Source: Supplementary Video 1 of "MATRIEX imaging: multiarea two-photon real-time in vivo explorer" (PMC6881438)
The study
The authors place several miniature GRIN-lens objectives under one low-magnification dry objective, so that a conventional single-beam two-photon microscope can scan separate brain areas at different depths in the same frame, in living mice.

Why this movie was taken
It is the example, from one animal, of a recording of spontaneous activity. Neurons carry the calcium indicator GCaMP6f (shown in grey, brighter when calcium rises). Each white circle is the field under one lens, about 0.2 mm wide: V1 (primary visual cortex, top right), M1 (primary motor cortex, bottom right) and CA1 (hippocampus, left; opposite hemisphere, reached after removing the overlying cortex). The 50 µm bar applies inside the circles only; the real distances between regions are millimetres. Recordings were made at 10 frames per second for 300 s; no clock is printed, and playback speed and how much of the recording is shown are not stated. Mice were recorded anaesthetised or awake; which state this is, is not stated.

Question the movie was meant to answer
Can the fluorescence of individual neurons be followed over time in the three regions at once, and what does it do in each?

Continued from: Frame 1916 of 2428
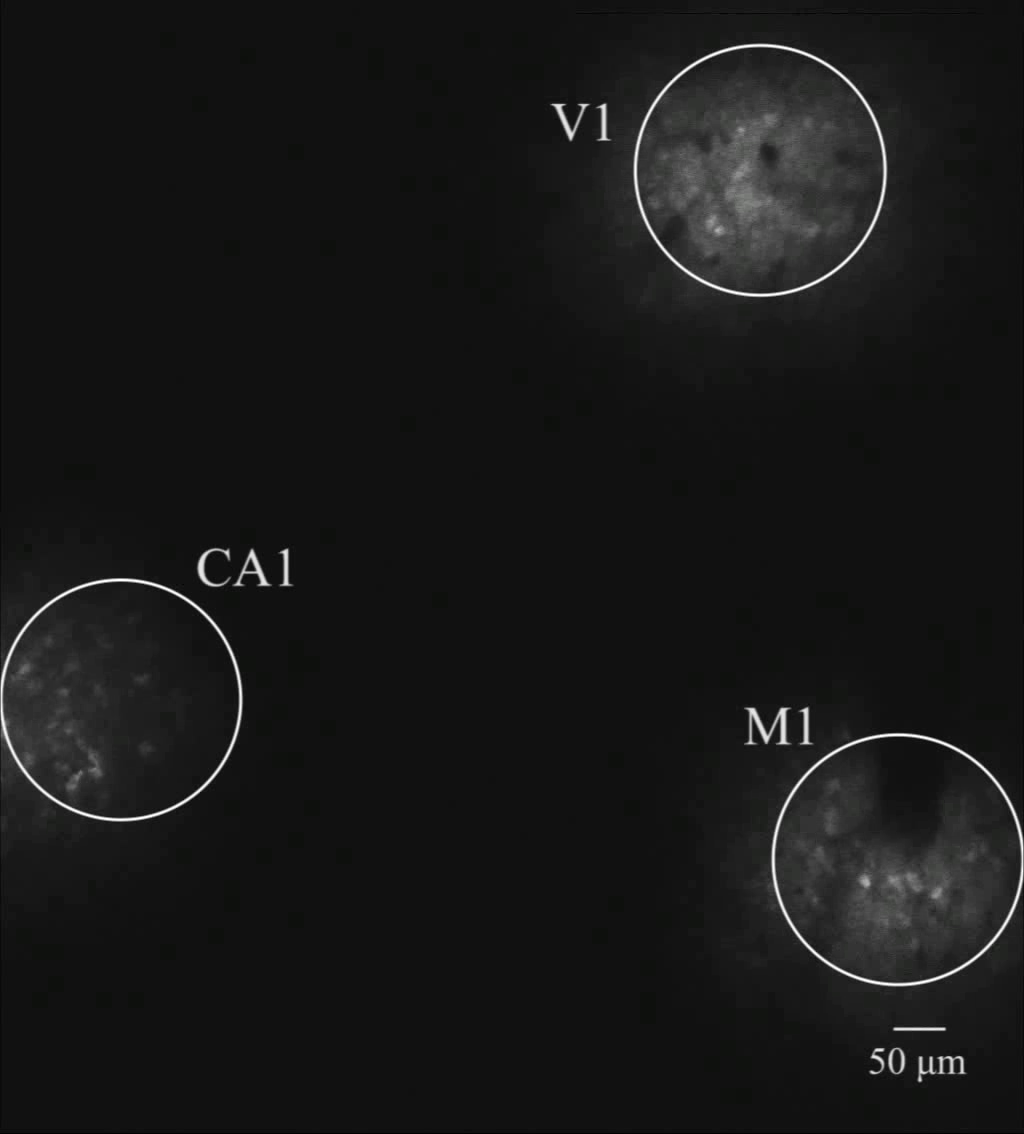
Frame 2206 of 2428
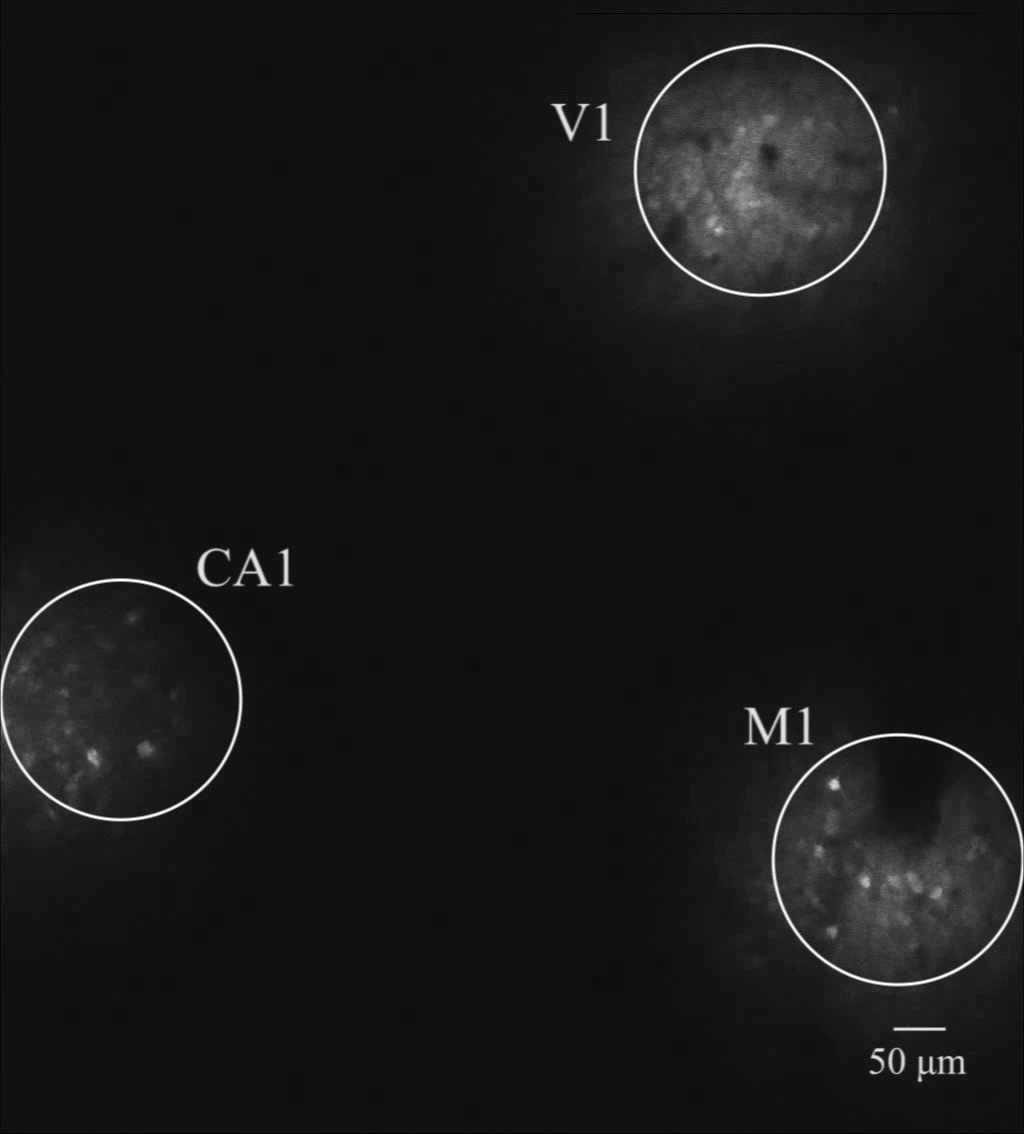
M1's strongest event returns exactly as before, with the same soma, process and companions, so it is the earlier event replayed and does not show waking cortex recruiting a group. In the second half of the interval the faint soma near the field's edge flares with its thin process, probably a dendrite, as other somata on the same side brighten. Spikes invading the dendrite would raise calcium in both compartments. The nearest companions peak and fade within tens of frames, the lower soma climbs to a long plateau, and the process sinks while the main soma is still at its brightest. By the current frame that cell is dimming. The steady row and notch argue against a focus shift.

CA1 is quiet while the M1 soma is still intense, then a cluster cell and a sparser-side soma brighten together as M1 declines. They may share input intermittently, and the two regions' peaks are not locked together.

V1 takes part in its own way. Separate somata flare before the M1 event, one by more than half, and another brightens as it peaks. At the current frame V1's diffuse glow reaches its highest level with M1's, about 8% and 6%, with only about 2% in CA1. The match to the first segment, at about 1,185 frames, is closest for this M1 cell.

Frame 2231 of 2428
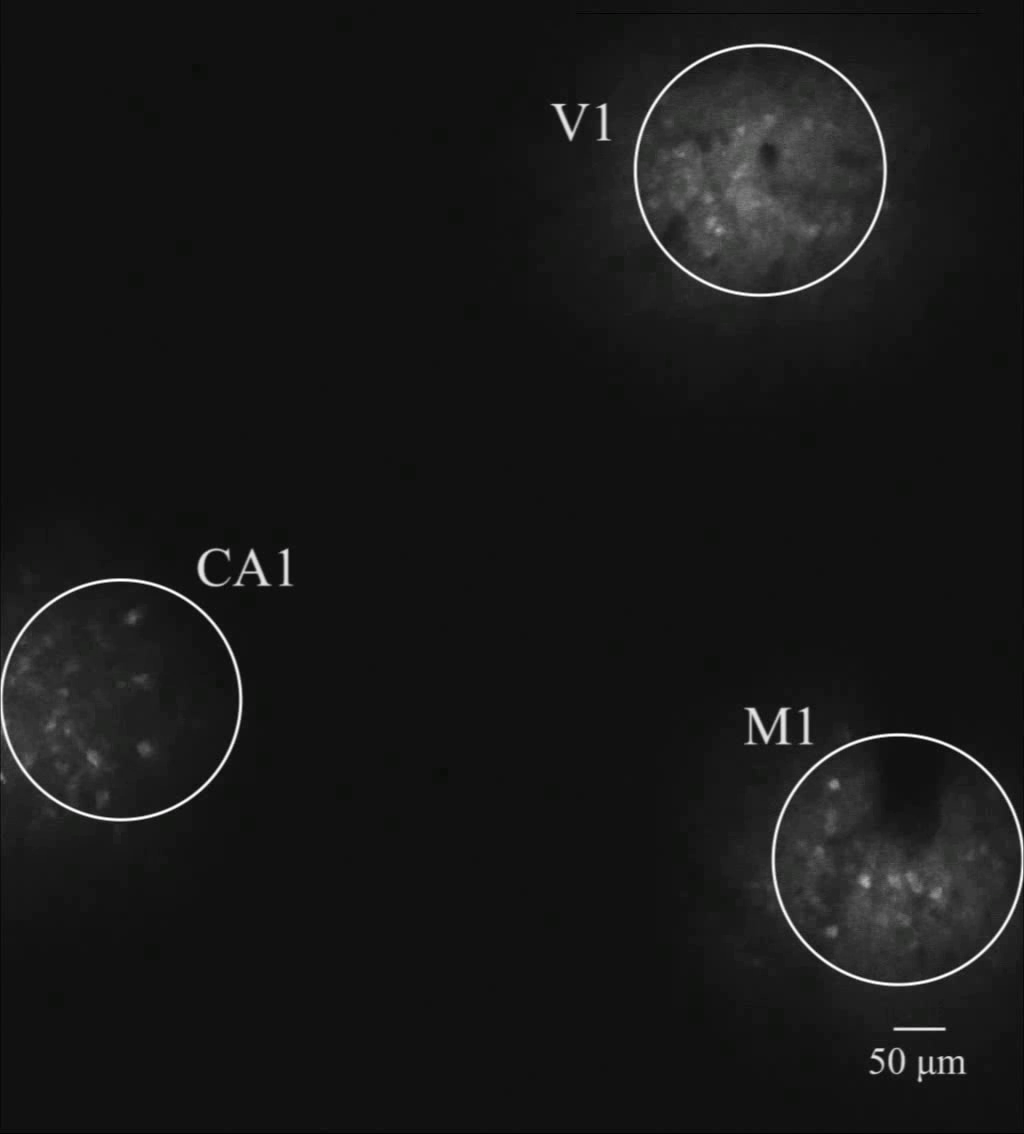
CA1 moves from a paired response to weak, wider recruitment, repeating the step seen in the first segment. The cluster cell and its sparser-side partner stay bright at first and then dim. By the current frame a few crowded-side somata, one near the upper margin and one farther into the sparse side have brightened, while the original pair no longer dominates. Only a minority of cells join, so shared excitation limited by inhibition is possible but independent firing would look much the same. Because the footage repeats, the resemblance is no evidence that anaesthetised and waking CA1 behave alike.

The M1 neuron that flared keeps losing signal without a second rise while its lower companion fades more slowly and the row persists, as expected when spiking stops and pumps clear calcium.

In V1 the diffuse glow falls from its peak, and M1's falls too, which completes a brief event shared by the two areas. Against that falling glow two small V1 somata brighten by about a fifth to a quarter at the end. Position and sharpness of the tissue do not change, so weak firing of these cells is the likelier cause, and no common movement of V1 and CA1 is needed.

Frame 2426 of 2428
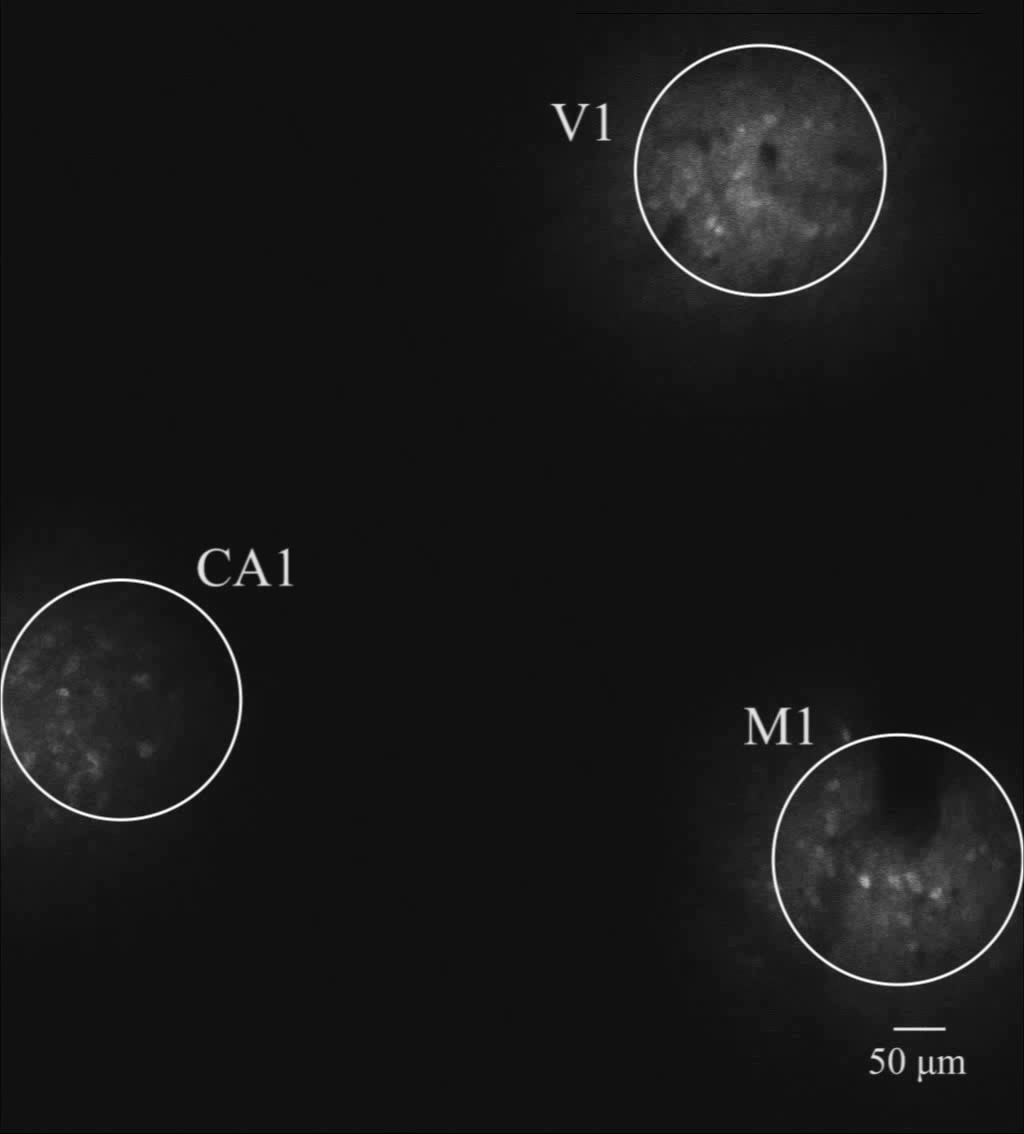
CA1 completes its cycle from wider recruitment through a lull to selective firing, again in the order of the first segment. The rise first strengthens, with several crowded-side cells and the sparser-side soma bright together. Most dim, the upper-margin cell more slowly. The cluster then rebuilds as an elongated signal before one compact spot flares far above its neighbours, other lower-side cells follow, and they fade by the end. Local excitation recruiting cells until inhibition or adaptation stops them could produce this cycle, though changing input could too.

M1's flared neuron and lower companion sink close to background without a second burst, confirming that their brightness was mostly activity. Two other M1 somata flare in between, the row persists, and a soma just beyond the field brightens at the end. V1 shows another short diffuse rise shared with M1, then small flares in at least three separate somata.

The second segment follows the first to its end, so the movie holds one recording and the states cannot be compared. In it CA1 has the largest and most frequent single-cell events, M1 and V1 have sparser ones, and the diffuse glow of V1 and M1 rises and falls together without delay (correlation about 0.7; below 0.3 when one is shifted in time). CA1 is at most weakly tied to either.

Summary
When neurons fire, calcium enters and brightens GCaMP6f, so flares report recent spiking slowly and indirectly. CA1 was the most changeable region, with small groups flaring, broader rises (near 1071), lulls, selective bursts and a brief group burst (1206–1226). In M1 a soma and a thin process, probably its dendrite, flared from about 901. The process was gone by about 1000 while the soma was near its ceiling, and the soma reached background near 1100. M1's row stayed bright, which favours high indicator content, although its cells also had brief rises. V1 had a strong diffuse signal and sparse flares in many different somata (for example 316, 476, 626, 921, 1131). The diffuse glow of V1 and M1 rose and fell together (for example 136, 266, 476, 866, 1021, 1106), with little in CA1.

"Anesthetized state" and "Awake state" cards introduce the two segments, but the second repeats the first about 1,185 frames later in all three regions, down to image noise. This is one recording shown twice, and which label is right is unknown. Waking effects cannot be judged.

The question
Yes for following neurons, within one recording. Individual somata can be followed at the same time in all three regions: at 921, for instance, V1 and M1 somata and a CA1 cluster cell rise together, and elsewhere they change separately. CA1 shows frequent, shifting small-group activity; M1 shows sparse local events over steadily bright somata; V1 shows sparse brief flares on a large diffuse signal. Single-cell peaks in different regions were not obviously locked, but the diffuse glow of V1 and M1 was tightly linked (correlation about 0.75 without delay, at most 0.18 when one trace is shifted), while CA1 was at most weakly linked to V1. Rates in real time need the playback speed. The anaesthetised–awake comparison is not answered.

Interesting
1. The same events under both labels. Cell traces agree closely between segments (most correlations 0.7–1.0), and noise matches better across the gap than between frames five apart. I am confident that the footage is reused. Only the raw recordings can show which state it is.

2. V1 and M1 diffuse signals are coupled but CA1 is not. Almost all tissue in both areas brightens, sideways movement is negligible, and the steadiest CA1 soma does not follow, so laser power is unlikely. A shared cortical or neuromodulatory input is my guess; coherent V1 neuropil is known from other work, and is stronger under light anaesthesia than in quiet waking (PMC5519560). Movement in depth remains possible. A calcium-independent reference signal, with pupil or EEG recording, would test this.

3. A crowded-cluster CA1 cell and a sparser-side soma are sometimes bright together (1021) and sometimes not (1206). Their correlation (0.41) exceeds that of every time-shifted version tested, but I chose this pair after seeing it, so confidence is modest. A longer recording with all pairs tested, then stimulation of one cell, would decide.

4. The M1 soma outlasts its process, nearby companions fade early, and a lower soma holds a matching plateau (956–1016). Continued spiking, slower somatic clearance, indicator saturation or a weaker process signal could explain the difference. I am confident of a local activity event, but not of its mechanism. Faster imaging with electrical recording would separate these.

